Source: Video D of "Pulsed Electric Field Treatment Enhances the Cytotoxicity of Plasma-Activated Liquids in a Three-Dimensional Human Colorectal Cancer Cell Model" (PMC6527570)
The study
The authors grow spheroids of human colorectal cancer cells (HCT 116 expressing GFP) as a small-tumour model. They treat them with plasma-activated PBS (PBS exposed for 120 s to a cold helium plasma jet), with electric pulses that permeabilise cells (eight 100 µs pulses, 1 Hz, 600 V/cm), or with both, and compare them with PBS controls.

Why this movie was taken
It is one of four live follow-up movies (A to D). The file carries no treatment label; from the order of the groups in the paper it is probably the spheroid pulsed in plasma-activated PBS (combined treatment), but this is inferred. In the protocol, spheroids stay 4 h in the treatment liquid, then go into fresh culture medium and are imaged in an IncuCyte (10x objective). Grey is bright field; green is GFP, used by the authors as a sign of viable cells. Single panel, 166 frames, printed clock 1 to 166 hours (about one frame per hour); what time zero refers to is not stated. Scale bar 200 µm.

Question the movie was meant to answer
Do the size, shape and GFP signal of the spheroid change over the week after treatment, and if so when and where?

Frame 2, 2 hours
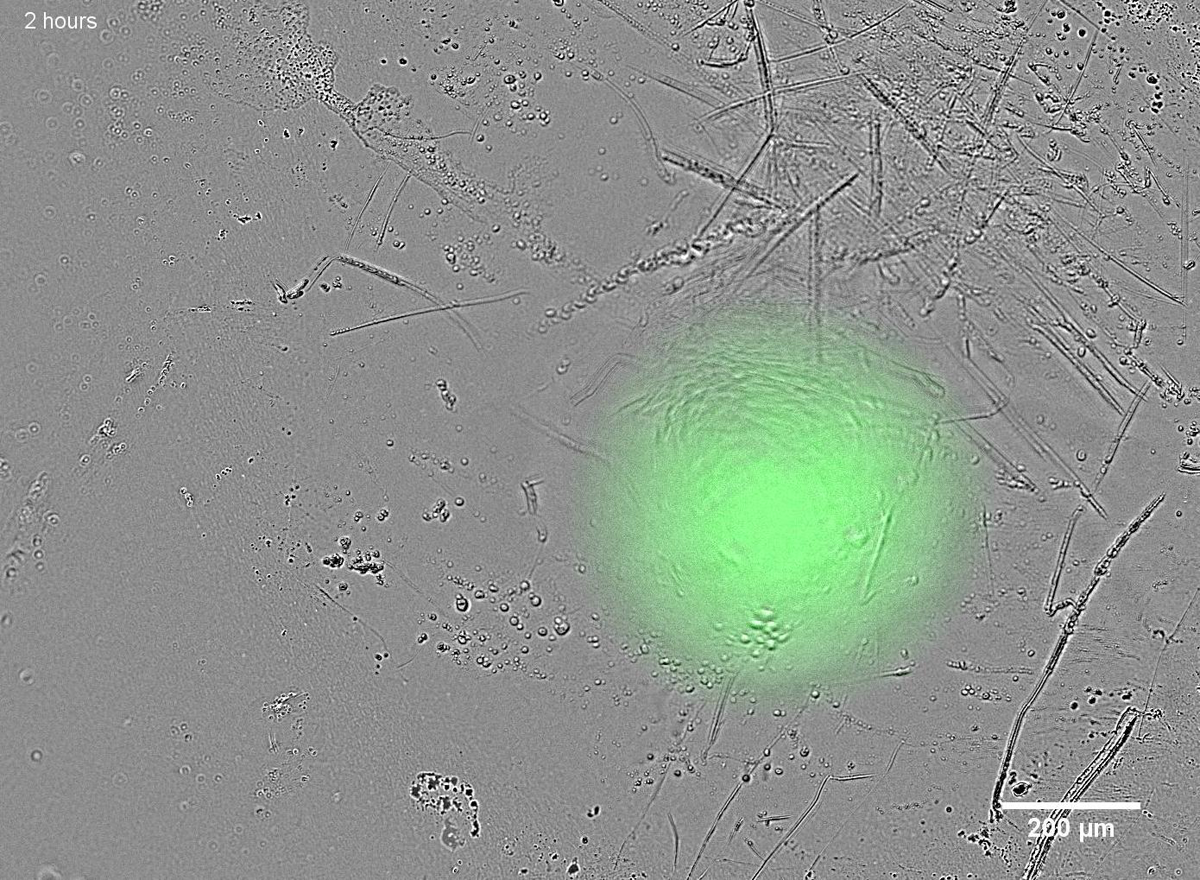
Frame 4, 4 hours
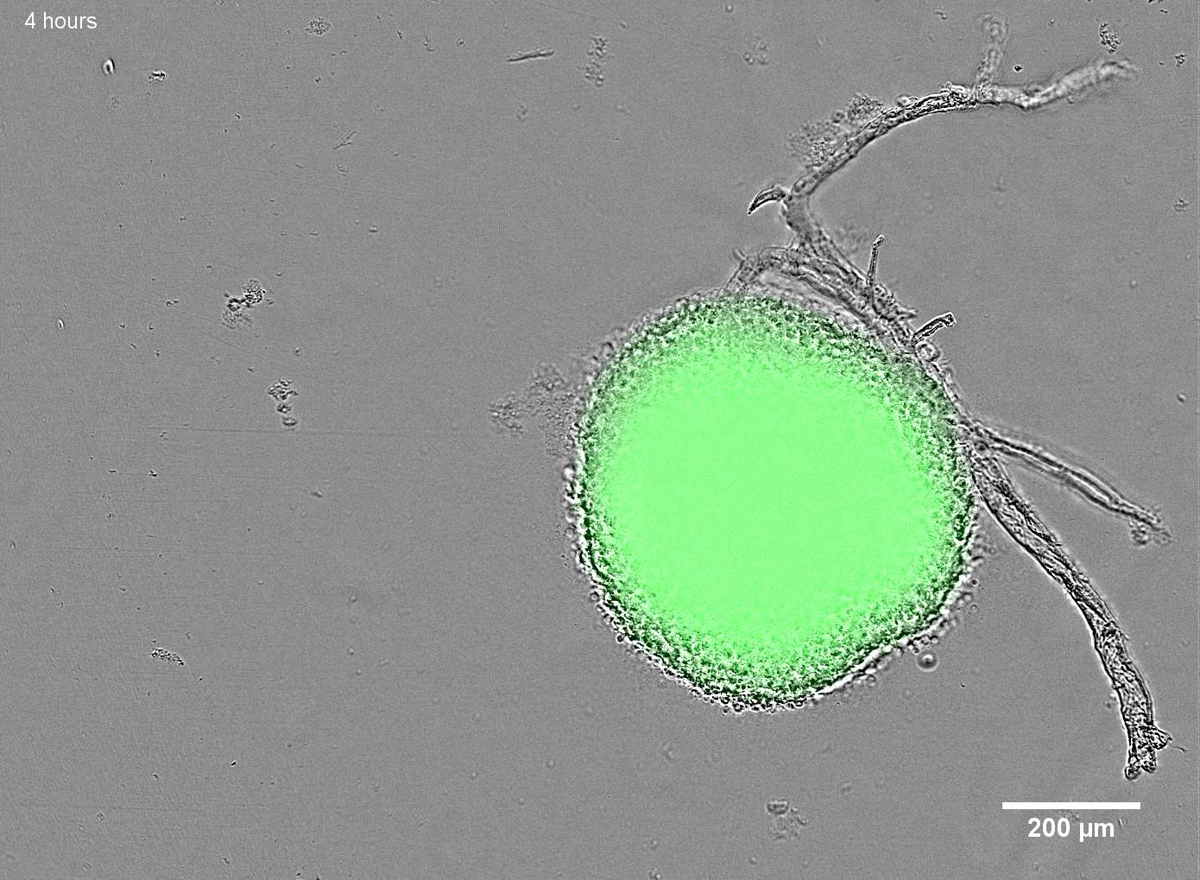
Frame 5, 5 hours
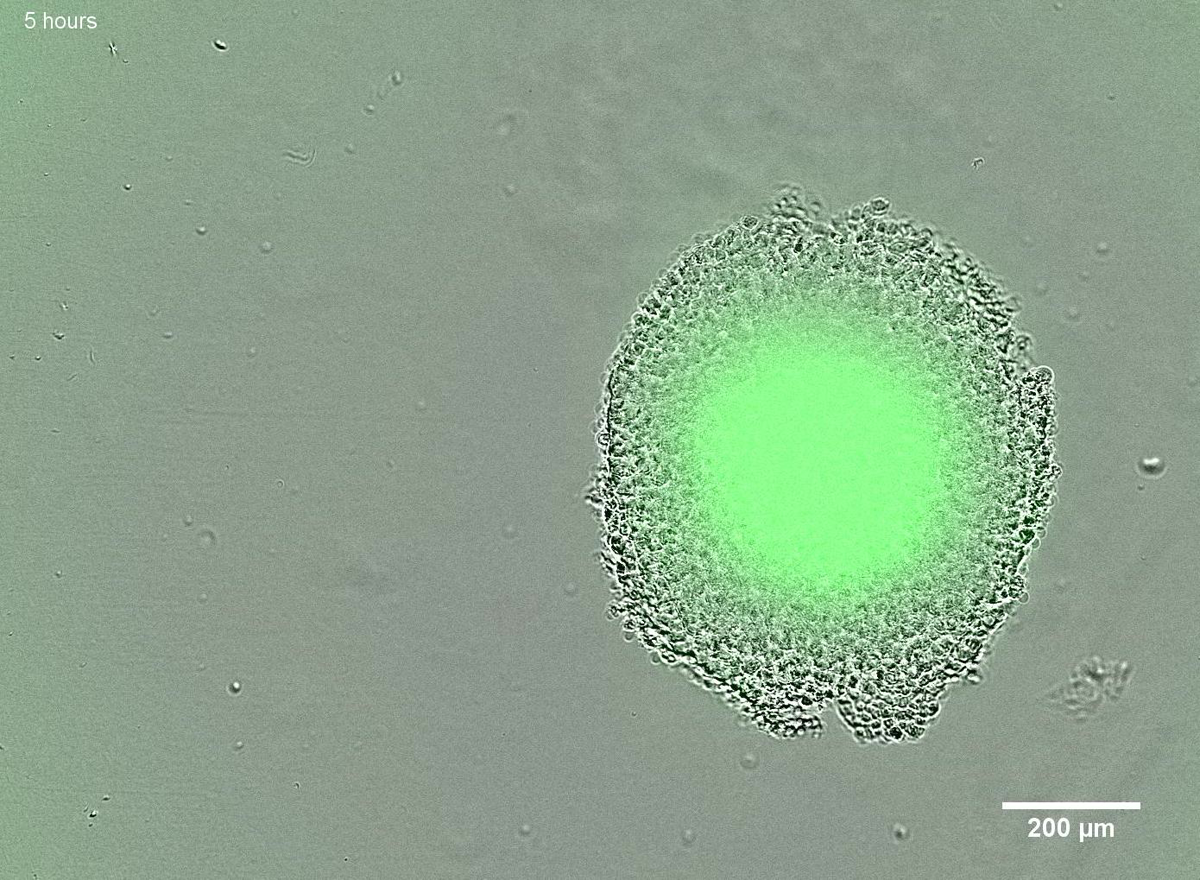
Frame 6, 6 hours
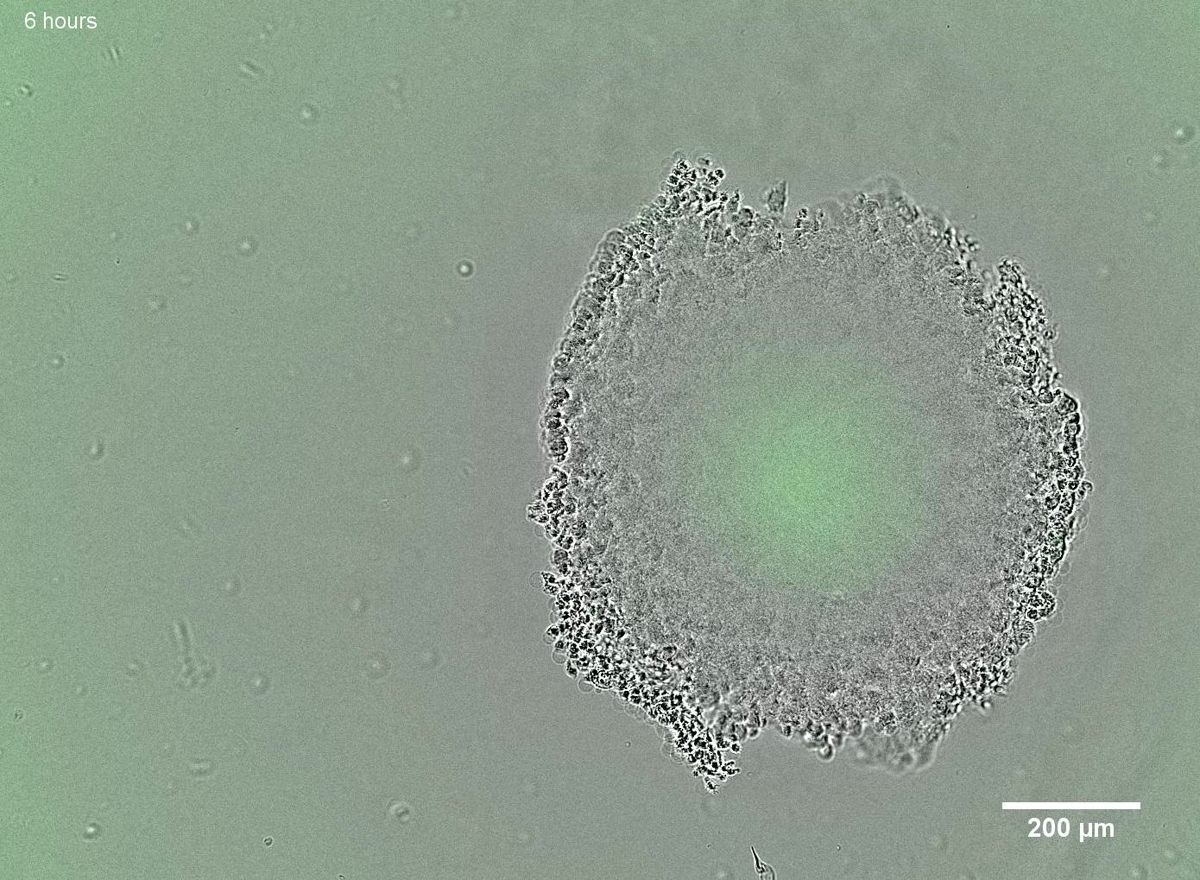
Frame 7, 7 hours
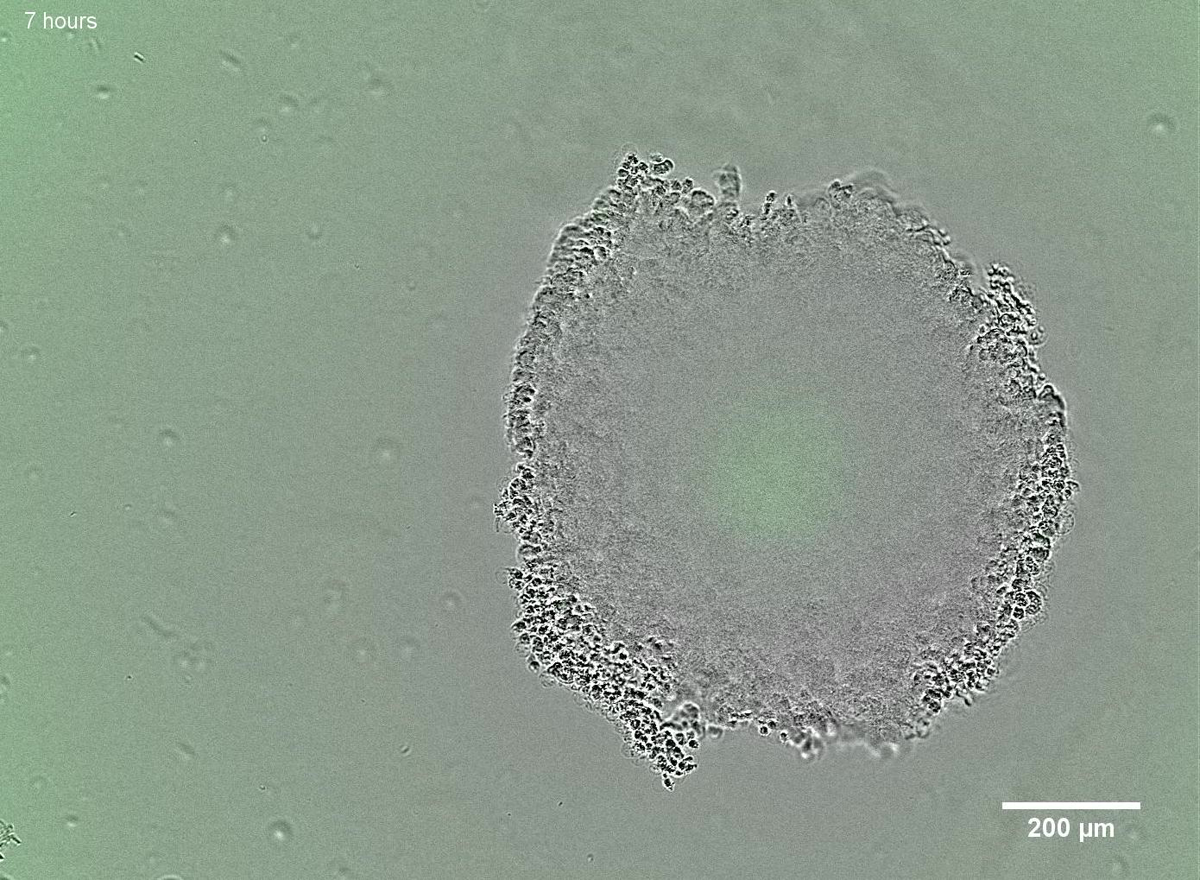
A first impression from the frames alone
Intact, bright spheroid collapses only after return to medium: possible calcium-paradox-like trigger. Frames: at 4 h the ball is cohesive and GFP-bright. In the first frame with medium glow (5 h) it is loosened and wider, and by 6 h even the core is mostly dark. Knowledge: adding calcium should strengthen E-cadherin adhesion, so loosening at this step is the opposite of what junctions alone would do. Cells with leaky membranes can be killed by calcium entry and ATP exhaustion. Inference: if the PBS was calcium-free, medium may have delivered calcium (or sodium-coupled water, or iron that activates residual peroxide) into cells already primed by oxidant and pulses. The lethal step could then be the rescue medium rather than the treatment hours. Coincidence with a fixed 4-5 h death delay, or shear from pipetting, remains possible.

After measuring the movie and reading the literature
Treated mini-tumours fall apart around a liquid change
In both films of tumour balls treated with the plasma-activated salt solution, the ball looked whole for four hours and began to fall apart in the same hour that it was moved into culture medium, while the two control balls only swelled and partly shrank back; whether the move, or calcium in the medium, caused the collapse was not tested.

Was the spheroid in movie D killed by four hours in plasma-activated PBS, or by the culture medium meant to rescue it? The deciding controls were not made: no spheroid was left unmoved, moved PBS-to-PBS, or given calcium-free medium. The films show timing, not cause.

The timing is real. Medium glow appears at frame 5 in four of four movies, and the supplement confirms that the first 4 h are in PBS or plasma-activated PBS and that D is the combined treatment. D is cohesive and bright at frame 4. Its radius is 24% larger at frame 5 and 44% larger at frame 7, while bright GFP retreats inward and is gone at frame 6. The display is saturated, so exact GFP loss is unknown, and hourly frames cannot say whether loosening began before, during or after the rinses.

Plasma-activated PBS without pulses (C) expands from the same frame to +61%, but loses GFP one to two hours later than D and keeps a live core. Both controls swell 17-19%, then shrink partly (still +5% and +13% at 12 h) with GFP intact. So collapse follows in two of two plasma-treated spheroids and zero of two controls; pulses are not needed.

One premise of the calcium idea holds: the PBS lacked calcium and magnesium. But injury in the combined group starts earlier: DNA damage and caspase spread through the spheroid within three hours in the treatment liquid. The pulsed spheroid in plain PBS met the same medium and survived. The change also brought two PBS rinses and a fall from 362 to 299 mOsm, so calcium, shear and water entry arrive together. Figure 4's '4 hours' images show PI and reduced GFP, but whether before the change is unclear.

My reading: cells are injured during treatment, and the change probably (about 55%) brings separation and rupture forward. For it: C and D loosen in the same hour despite different caspase levels, and controls react too. Against it: C's slower GFP loss, a 3-4% gain before transfer, and a study in which spheroids left in plasma-activated medium fragmented at 4-8 h while those moved at 4 h did not collapse early. A fixed death delay remains a strong rival.

The nearest paper, with almost the same protocol, measured PI uptake with a 1.8 h half-time after this transfer. The source paper states death by 6-7 h; in the text I read it does not discuss the coincidence with transfer or the control swelling.

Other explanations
1. Calcium re-entry on return to medium (the reader's reading): about 12%. For: the PBS contained no Ca2+ or Mg2+; P-A PBS without pulses also collapses, so pulse pores need not be the entry route. Against: caspase and DNA damage in the combined group precede the medium; the pulsed spheroid in plain PBS meets the same medium and survives (1 of 1); a plasma-activated culture medium gives a similar crown of detached cells with no Ca2+ step. Untested here.
2. Fixed death delay, transfer coincidental: about 40%. For: damage spreads inward during treatment; no-transfer fragmentation at 4-8 h in PMC6425039; C loses GFP later than D. Against: C and D start loosening in the same gap, and A and B respond there too.
3. Shear from two PBS rinses and medium addition: likely a contributor. For: rinses stated; in PMC7072520 massive detachment, with living cells in the magnesium arm, followed a medium change. Against: expansion continues 2-4 h after handling; controls keep GFP.
4. Hypo-osmotic step: possible contributor. P-A PBS is 362 mOsm, PBS 299, so treated spheroids drop about 17% at the rinse; ideal swelling would be about 6-7% in radius (calculation), far below the +44 to +61% seen, and A and B swelled without that drop.
5. Iron or residual peroxide in medium: about 3%. The liquid was removed and rinsed twice; medium with pyruvate and serum removes peroxide (a check and established knowledge).
6. Imaging artefact (focus, bleaching, gain): excluded as the main cause; controls keep saturated GFP under the same imaging and D frames 4-7 are in focus.

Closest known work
Nearest: PMC7140060 (opened, passages). Near-identical protocol and HCT 116-GFP spheroids, Ca/Mg-free P-A PBS for 4 h, two rinses, DMEM. PI uptake followed only after the change; half-time 1.8 h, plateau 8 h. Same: membrane failure in the first hours in medium. Left as new: brightness and cohesion are kept through the 4 h before, and controls swell at the same step.
PMC6425039 (opened, passages): plasma-activated culture medium, human colorectal spheroids; crown of detached cells at 4-8 h with no transfer, at 24 h when moved at 4 h. Differs: liquid is culture medium. Counts against transfer being required.
PMC7072520 (opened, passages): calcium or magnesium electroporation of HCT-116 spheroids; immediate swelling with both, massive detachment after a medium change, lasting damage with Ca2+ only. Differs: 168 mM salt present during pulses.
PMC4669124 (opened, passages): calcium electroporation lowers ATP and shrinks cancer spheroids, 168 mM. PMC4390219 (abstract only): 1-5 mM calcium during pulses, ATP depletion and death.
PMC9498962 (abstract only): plasma-liquid death through membrane lipid peroxidation.

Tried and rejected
The first outline script returned nothing. The rewritten mask fails on A/B frame 6, D 2-3 and some later D frames, and fibres inflate D 1 and 4; radial profiles and a fibre-free sector replaced it, then the same method was run on all four movies. That check weakened two points: control shrinkage is incomplete, and B's lower-left sector does not expand at frame 5. Integrated green was rejected because of saturation and uneven medium glow. A treated-only expansion before transfer is +3-4%, too small to claim and too large to rule out. D frames 2-3 are not exact copies (correlation 0.70). Searches for calcium re-addition after oxidant in calcium-free buffer, plasma-liquid calcium entry, post-pulse osmotic steps and spheroid swelling found no direct precedent; they match titles and abstracts only.

